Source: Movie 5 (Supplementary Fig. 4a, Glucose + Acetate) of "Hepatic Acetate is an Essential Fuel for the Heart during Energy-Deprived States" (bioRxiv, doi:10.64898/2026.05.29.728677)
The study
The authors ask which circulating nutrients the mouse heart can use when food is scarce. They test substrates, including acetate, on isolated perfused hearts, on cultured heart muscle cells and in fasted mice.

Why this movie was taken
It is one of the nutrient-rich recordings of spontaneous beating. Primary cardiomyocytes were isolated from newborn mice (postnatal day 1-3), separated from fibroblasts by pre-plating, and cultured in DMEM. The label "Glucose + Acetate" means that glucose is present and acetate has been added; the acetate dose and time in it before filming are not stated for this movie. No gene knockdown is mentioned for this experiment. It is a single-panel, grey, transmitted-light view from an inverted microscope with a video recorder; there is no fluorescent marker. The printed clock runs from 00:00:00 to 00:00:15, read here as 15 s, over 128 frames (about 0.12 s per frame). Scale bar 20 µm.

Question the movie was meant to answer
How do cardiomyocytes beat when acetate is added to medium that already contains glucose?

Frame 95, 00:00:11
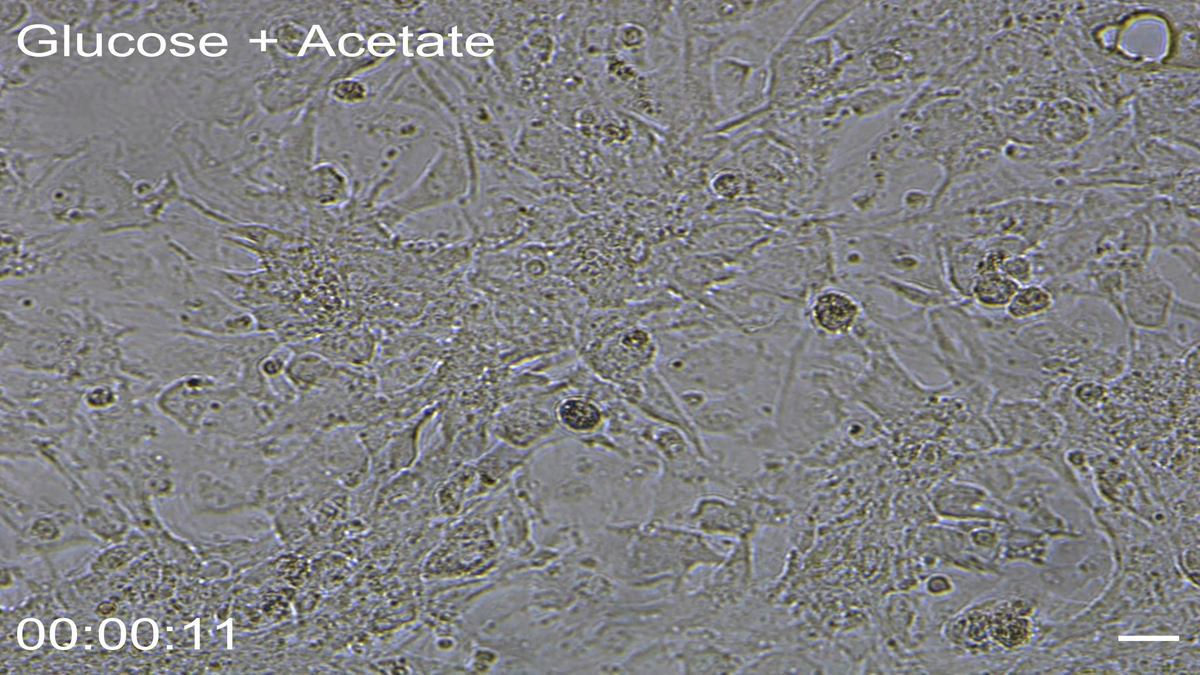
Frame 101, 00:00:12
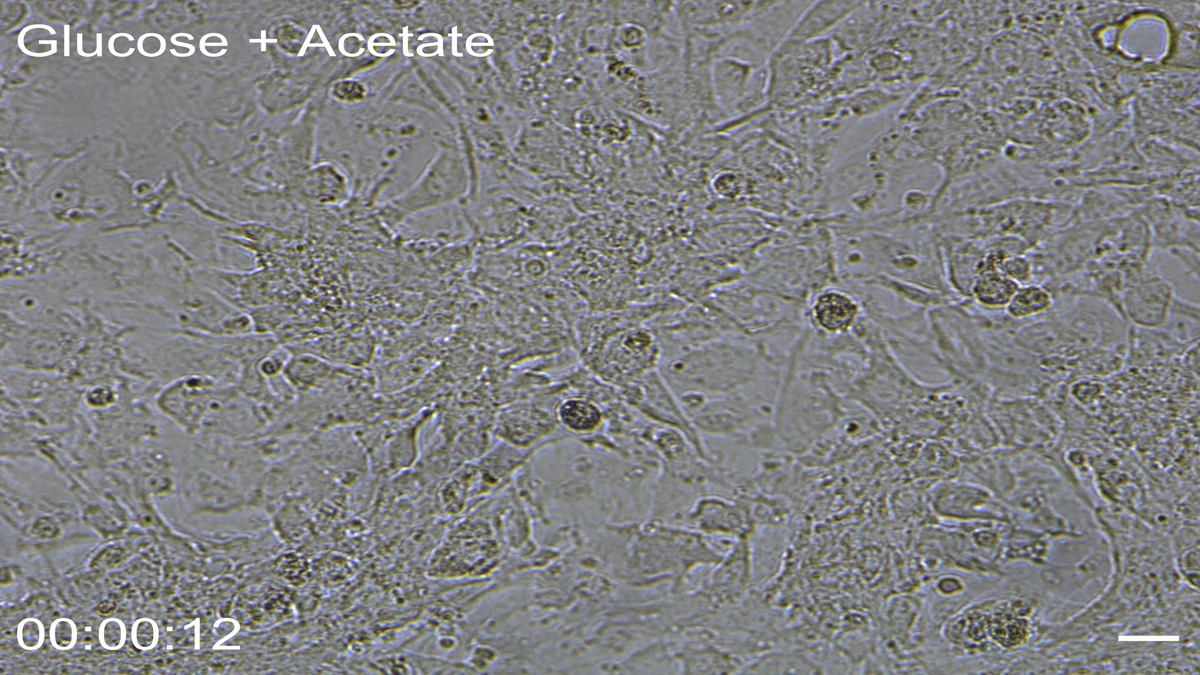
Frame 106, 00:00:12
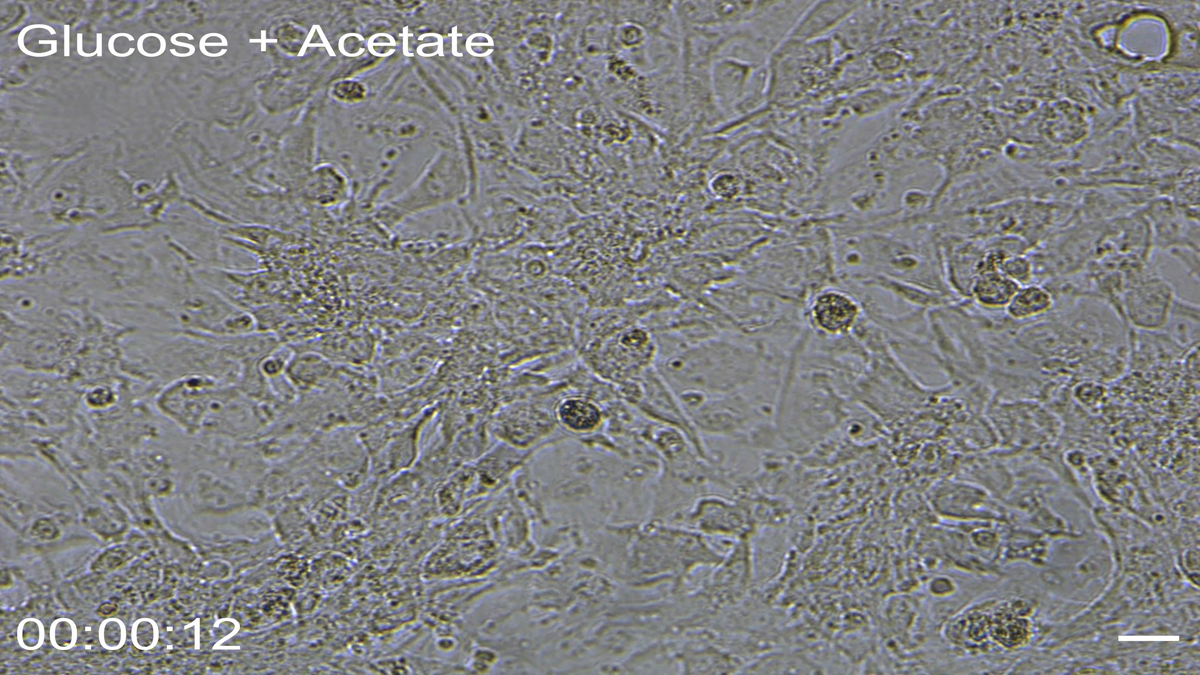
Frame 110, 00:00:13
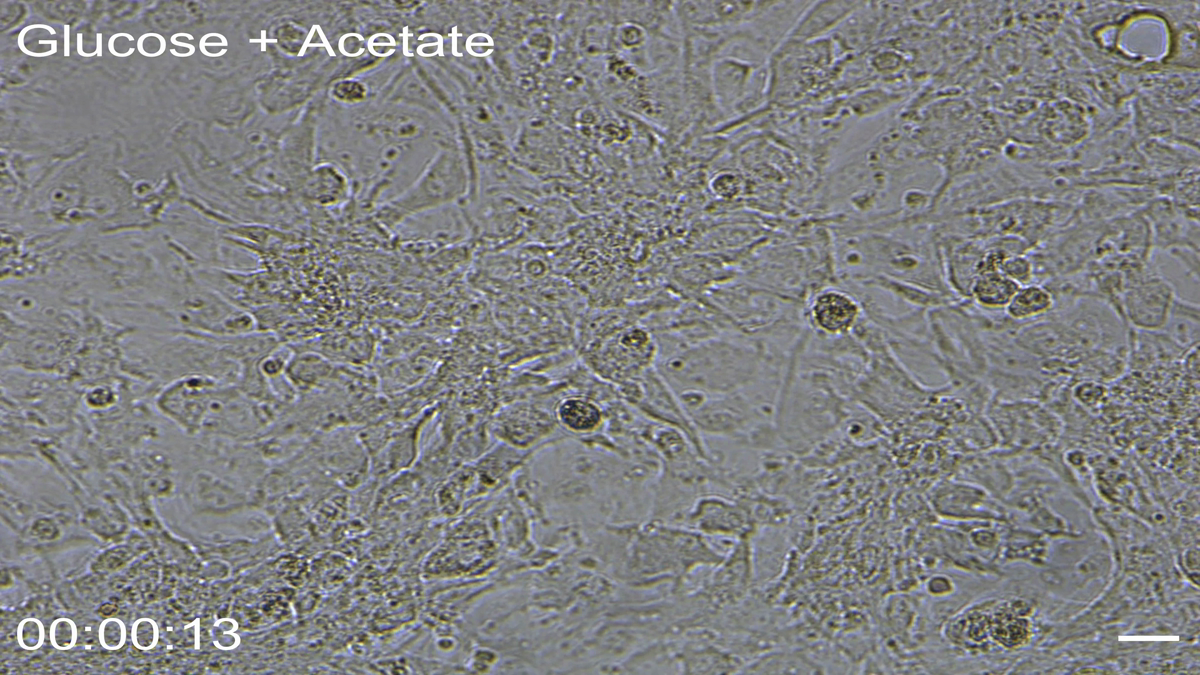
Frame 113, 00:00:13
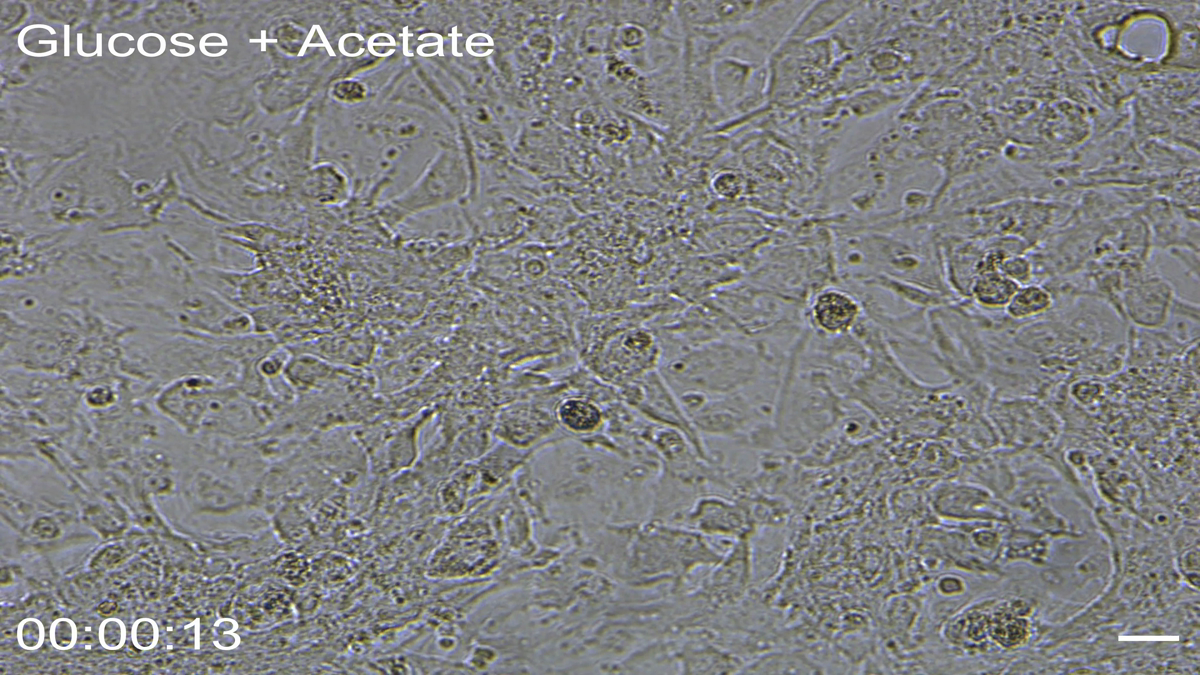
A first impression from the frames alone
Possible dropped beat or brief conduction block: one group contracts while the other rests, then both return in step. Seen: contractions fall on odd frames up to about 99 (all regions are contracted at 95), and the sheet is near rest at 101. The lower-right and lower-left cells are then drawn in strongly while the left and central tissue stays almost relaxed. The left and central tissue shortens clearly only about two frames later, and by 106 everything contracts fully. The left and central group therefore shows a gap of about five frames in a run that is otherwise about two frames per beat, with full-strength beats on both sides. A steady rhythm drifting slowly against the camera should fade gradually, not stop and restart at full size. Inference: a beat may have started in or reached only the lower-right and lower-left group, after which the groups re-synchronised. In weakly coupled neonatal sheets, intermittent block at narrow bridges between islands is well known. A contraction hidden between frames, or a timing fault in the file, remains possible.

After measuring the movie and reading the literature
Apparent skipped heart-cell beat is probably frame timing
In a dish of beating newborn mouse heart cells, an apparent moment when one patch beat without its neighbours is better read as the ordinary early part of a beat, caught by a video that is too slow and appears unevenly timed, although the deciding moment was not filmed.

Neonatal heart cells in a patchy sheet pass each beat from patch to patch, so for part of every cycle some tissue is shortened while the rest is not. Do frames 95-106 show more: a beat that reached the lower patches but missed the left and central tissue? The decisive tests, true frame times and a frame between 102 and 103, do not exist in this file.

The first reader's pattern is partly there. The centre, granular cell and top right shorten at 99, stay almost at rest through 100-103, and shorten again at 104. At 102 the lower left is at 0.62-0.72 of full contraction, the lower right at 0.46, the centre at 0.13. But the lower patches also rest at 100, 101 and 103. One frame differs.

That frame is an ordinary onset. In 18 of 18 onset frames the lower left leads, then the lower right, then the centre, and twelve other onsets predict frame 102 within about one residual SD in five of five later regions. It carries no evidence that the wave then failed.

What follows is unusual. In 16 of 18 onsets the centre is seen contracted one frame later; after 93 and 102 it is not. That counts for a failed beat. However, in both cases the lower patches are also more relaxed than usual: after 102 the lower left reads 0.00-0.01, where 8 ordinary slow pairs predict 0.06-0.11 (SD 0.012-0.017). Failure of the centre alone would not cause that; extra elapsed time, or a brief beat of the whole sheet, would.

Uneven frame timing has support elsewhere in the movie. Similar onsets lead to three separate outcomes. In frames 38-92 one short interval in five reduces unexplained variance from 0.60 to 0.16, and 0 of 300 random placements of short steps did as well as a 1-in-5 fit. Decoding 91-108 puts long steps at 93>94, 100>101 and 102>103.

Several results go against this reading. The regular rule fails at 93-103, so extra irregular steps must be assumed there. The decoded fit is worse than in a control stretch, and a looser version is no better than shuffled frames. Other movies gave no independent proof. The implied rate of about 250/min exceeds the plotted 208-231.

I put uneven timing at 75%, a pause or irregular beats at 15%, regional block at 8%. The paper plots only beat rate (Figure S4B), and the passages found give no frame rate. Variable regional lags have been resolved with faster video in rat cultures (PMC8886216); nothing biological is left as new. Filming above 100 frames/s with recorded time stamps would decide.

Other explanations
(1) Whole-sheet pause or irregular beats near 93-103, about 15%. For: all seven regions rest at 100 and 101, the only such pair. Against: regular 1-in-5 spacing plus one free pause fits 91-108 poorly (rms 0.27, v 0.125 for free 1-3 steps, which has more freedom). Several irregular beats were not modelled.
(2) True regional block, the centre missing the frame-102 beat, about 8%. For: the centre is not seen contracted after 102, against 16 of 18 onsets where it is. Against: the lower patches are also unusually relaxed at 103, and the centre at 102 is where it should be for that stage.
(3) Unusually brief or aborted contraction of the whole sheet at 93 and 102, about 2%. For: all regions rest one frame later. Not separable from a longer frame interval in this file.
(4) Extra beat starting in the lower group: no support; the lower left leads in 18 of 18 onsets.
(5) Exact duplicate frame: none found.
(6) Evenly timed camera drifting against a steady rhythm: does not fit 38-92 (0.60 unexplained).

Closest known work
PMC8886216 (opened, passages), nearest: neonatal rat cardiomyocyte cultures filmed at 30-100 frames/s; one cluster contracts 100-160 ms earlier than another on some beats, and synchrony varies over time. Same: regional lag in a neonatal sheet by transmitted light. Differs: rat, faster filming, lag changing from beat to beat; here the order is fixed in 18 of 18 onsets and a failed beat cannot be resolved. Nothing biological is left as new.
PMC5081362 (abstract only): simulated myofibroblasts slow conduction and cause ectopic activity.
PMC7904933 (abstract only): myofibroblast current slows conduction in rat co-culture. Both offer a possible cause of lag, untested here.

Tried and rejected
- Exact duplicates: none.
- One steady rhythm over frames 5-125: fails with even (0.43) and with regular 1-in-5 spacing (0.40); 1-in-5 spacing alone fails at 91-108 (rms 0.40).
- Free decoding that refitted the waveform: unstable step sequences; discarded with its delays, so no lag in milliseconds is claimed.
- Zero-length steps: decoding uninformative (24% of shuffles as good).
- Uneven spacing in Movies 4 and 6: only slight improvement over even spacing. Lag-5 correlation of frame differences (0.58 Movie 6, 0.28 Movie 4, 0.20 Movie 1) is not independent support, since rates near 0.4 and 0.2/0.8 cycles per frame repeat every 5 frames.
- Frame 95 lies farthest from any other frame in the main movie (0.13 of range, median 0.033); frame 102 does not stand out (0.01).
- A check failed on a code error; rerun as 17.

